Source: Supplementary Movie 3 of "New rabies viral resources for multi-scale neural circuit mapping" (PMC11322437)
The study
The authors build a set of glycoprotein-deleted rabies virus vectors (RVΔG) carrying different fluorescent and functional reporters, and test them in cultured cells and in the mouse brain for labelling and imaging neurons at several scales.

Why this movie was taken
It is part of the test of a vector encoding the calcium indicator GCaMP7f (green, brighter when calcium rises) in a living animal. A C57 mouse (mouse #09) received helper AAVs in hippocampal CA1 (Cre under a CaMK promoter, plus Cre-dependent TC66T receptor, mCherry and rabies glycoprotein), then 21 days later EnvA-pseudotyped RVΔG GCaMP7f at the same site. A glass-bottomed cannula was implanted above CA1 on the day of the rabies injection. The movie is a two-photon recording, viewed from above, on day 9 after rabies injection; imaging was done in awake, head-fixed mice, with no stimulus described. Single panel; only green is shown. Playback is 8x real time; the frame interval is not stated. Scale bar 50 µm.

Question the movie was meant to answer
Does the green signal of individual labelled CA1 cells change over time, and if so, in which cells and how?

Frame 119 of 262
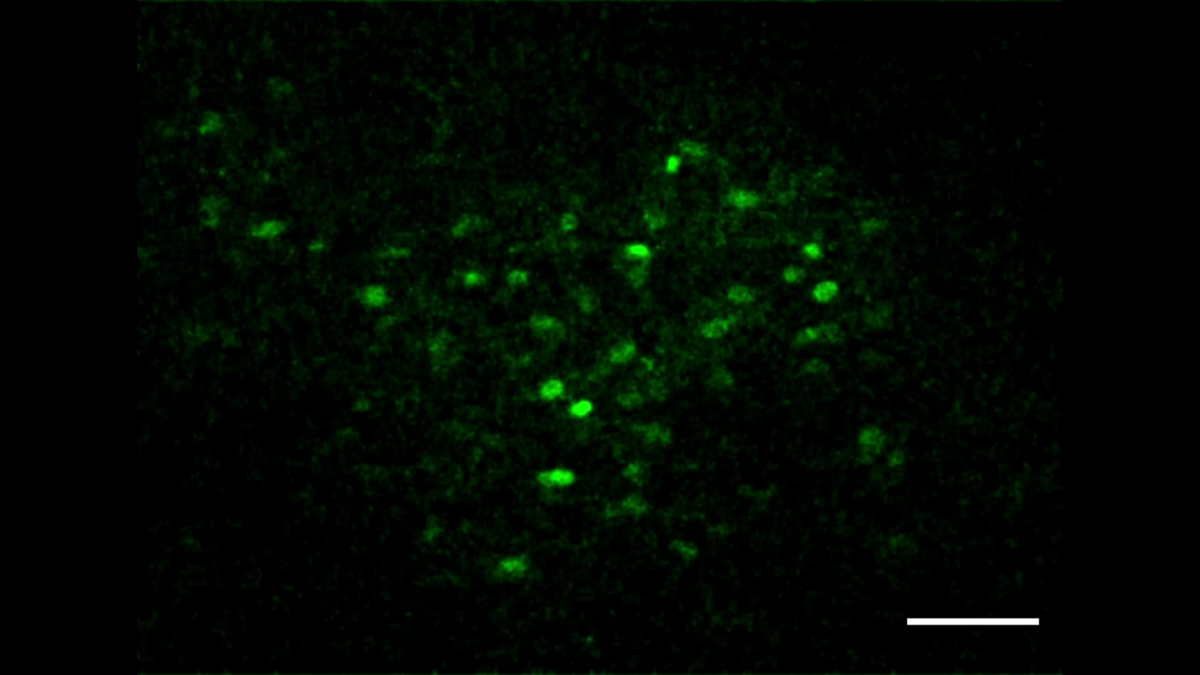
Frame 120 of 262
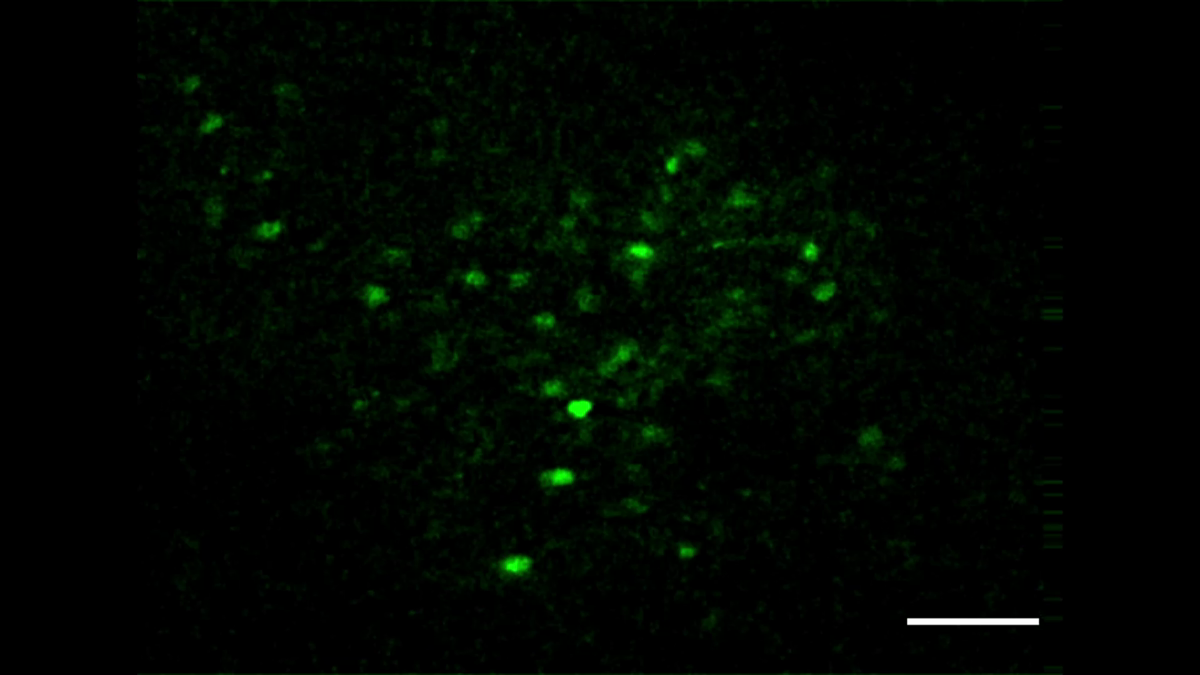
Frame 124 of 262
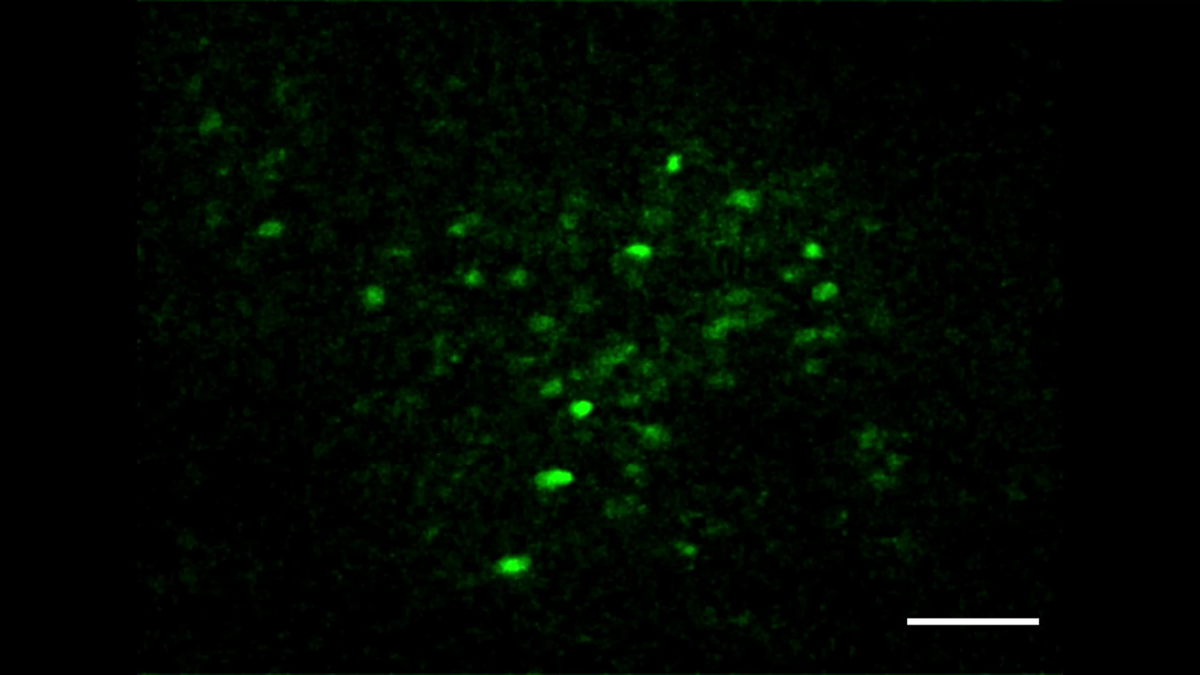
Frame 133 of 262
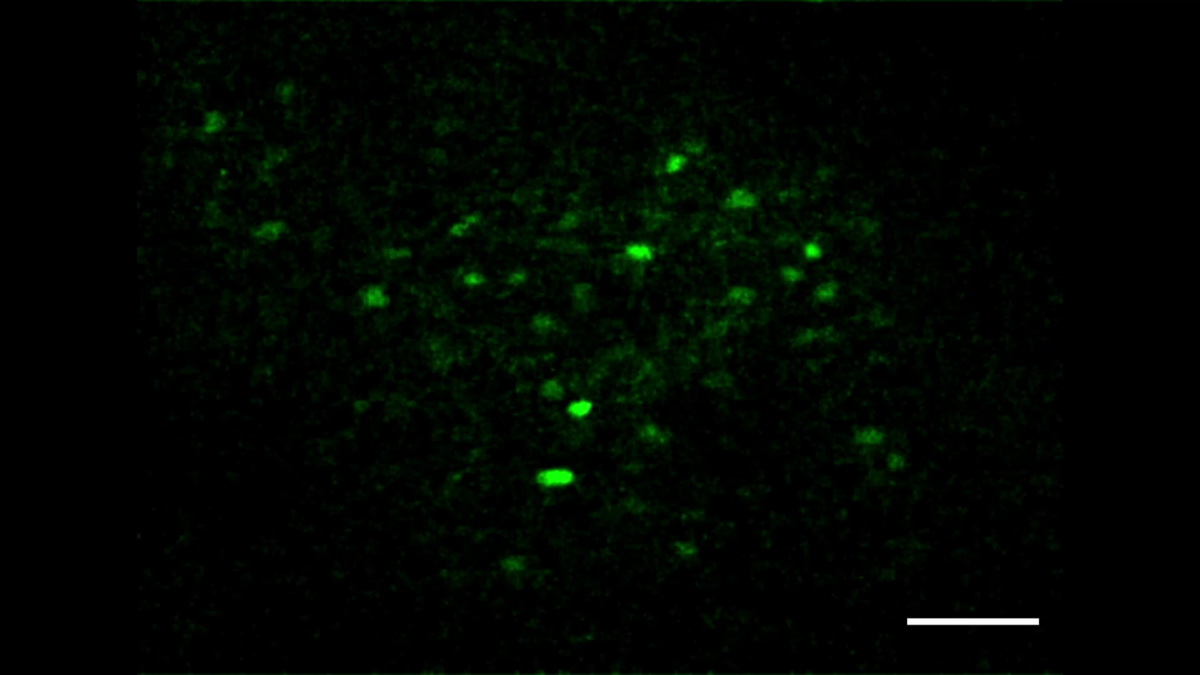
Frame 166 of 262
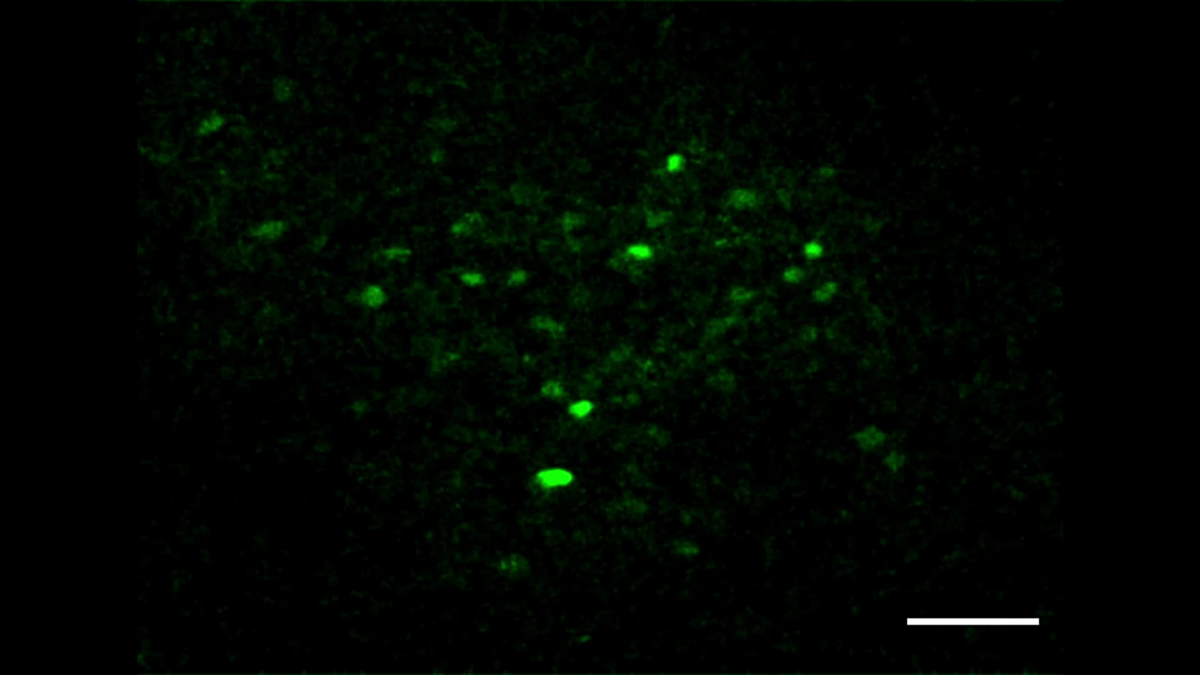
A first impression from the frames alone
Nearly the same set of cells lights up in two shared events about 140 frames apart, with at least one cell dropping out. In frames 119 and 262 the same cells stand out: the companion of the bright top soma, the larger right-margin soma, the cell just right of centre, the elongated cell beside it, an elongated cell below the right margin, the lowest neuron, a faint body low on the left, and a small far-left spot that is not evident in most other sampled frames. The soma touching the steadily bright cell is strong at 119 but dim at 262. Other shared events, such as 60, recruit a partly different mix. This could be a recurring CA1 ensemble, possibly of virus-linked cells. The main rival is a return to the same focal depth, since both frames fall close to signs of movement. The drop-out of one central cell argues against depth alone.

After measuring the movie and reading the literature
Some hippocampal cells recur across shared activity bouts
In one awake mouse, a subset of virus-labelled hippocampal cells brightens together in later bouts of activity, but the two frames first noticed share only 8 of 18 cells and their specific match does not survive a check against changes in steady cells.

CA1 of awake, head-fixed mice is known to show bouts in which groups of cells are active together. The question was whether frames 119 and 262 show the same group, and whether that is neural or a return to one focal depth.

The decisive tests cannot be run: there is no calcium-insensitive channel, no mCherry, no behaviour, and one recording. The best substitute went against the pair. When variation of 14 steady cells is regressed out, the 119-262 match among the other 83 spots drops from 0.47 to 0.09 (p=0.22). That control is harsh, because steady cells also carry the sensor, but the pair on its own cannot carry an ensemble claim.

What is seen is more modest. Most of the named cells do stand out in both frames, yet the overlap is 8 of 18 spots, not nearly all. It exceeds time-shuffled traces (p=0.0035), though the pair was chosen after looking. The far-left spot is also strong in four other frames. The soma beside the steady bright cell is strong in 1 of 262 frames, so it is a chance participant rather than a lost member, and says little about depth.

A better-supported recurrence lies elsewhere. The bouts at 119-132 and 167-184 have similar mean patterns (0.86), and frame 262 resembles 177 (12 of 18 spots) far more than 119, which ranks 19th. Of 14 spots active at 262, 10 are members of the 167-184 bout. These matches survive the steady-cell control (0.46 to 0.55, p≤0.003). Strict membership is looser: 4 of 26 spots between the two bouts, 3 of 30 across both bouts and 262. The likeness therefore rests on a few strong cells with graded recruitment. Earlier bouts use a partly different mix (0.26 to 0.54 with later bouts and 262, apart from 0.14 for 77-98 with 262).

Depth remains the main rival. For it: 13 of 14 steady cells are up at 262, and steady cells deviate unusually at both frames. Against it: their pattern is uncorrelated between the frames (0.03), few exceed 3 SD, and at 172 their median change is zero while the ensemble is strong.

A link to movement is suggested (p=0.047) but two movement episodes had little activity; it is untested. So is wiring among the cells.

The paper describes single-cell responses; its Fig. 6F example traces look aligned by eye without comment, and Fig. S5 could not be opened. Synchronous CA1 groups in head-fixed mice are established. What is left is one rabies-labelled example: ordinary, probably real in the later bouts, unproven for the pair named.

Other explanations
Common focal depth: about 15% as the main cause of the recurrence; for the 119-262 pair itself it cannot be excluded (about 30%). For: the pair fails the steady-cell regression; steady cells deviate unusually at 119 and 262 (98th and 97th percentile); 13 of 14 steady cells are up at 262; steady-cell brightness predicts 25% of ensemble variance; the measure does rise at disturbed frames 120 and 216. Against: steady-cell patterns at 119 and 262 are uncorrelated (0.03); only 2 and 1 of 14 steady cells exceed 3 SD; at 172 the median steady-cell change is 0.00 while the ensemble is strong; the brightest steady cells change under 5% on average.
Generally excitable cells joining every large event: about 12%. For: with other events controlled, 119-262 falls to 0.28 (p=0.007) and to 0.15 (p=0.14) in the 45 strongest spots. Against: 126-172 and 177-262 survive; bouts 57-68 and 77-98 match 167-184 less (0.51, 0.33).
Whole-field brightness or neuropil: about 3%; results hold after subtraction.
Synaptically linked network or day-9 pathological synchrony: about 5%; no data here can judge it.
Duplicated frames: rejected.

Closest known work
Nearest opened: PMC11501041 (passages). Two-photon CA1 in head-fixed mice in the dark: synchronous calcium events in rest activate functionally orthogonal assemblies, citing Malvache 2016; activity rises in locomotion. Same: spontaneous awake co-active groups in CA1. Differs: GCaMP6m, treadmill record, 115-402 pyramidal cells per field, several mice.
PMC9640218 (opened, a check, passages): CA1 assemblies found by event similarity, linked to ripples recorded with electrodes. Differs: electrical record, no rabies.
PMC10849964 (opened, a check, passages): functional imaging of rabies-labelled cortical networks; passages read cover visual tuning, not spontaneous groups.
PMC12517686 (not opened, abstract): synchronous CA1 ensembles by voltage imaging.
PMC9142754 (not opened, abstract): rabies tracing from single hippocampal cells.
Left as new: only that similar recurrence is seen in one field labelled by rabies-delivered GCaMP7f.

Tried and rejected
In-plane motion as the cause (residual shift vs active cells rho -0.08; shift plus combs cross-validated r 0.03). Duplicated frames. Frame smoothing (background lag-1 correlation 0.04). A special 119-262 link (not robust). A discrete shared cell set across all bouts (3 of 30). The drop-out soma as Fig. 6D cell 3. Padding error at frame 262, corrected in a check.

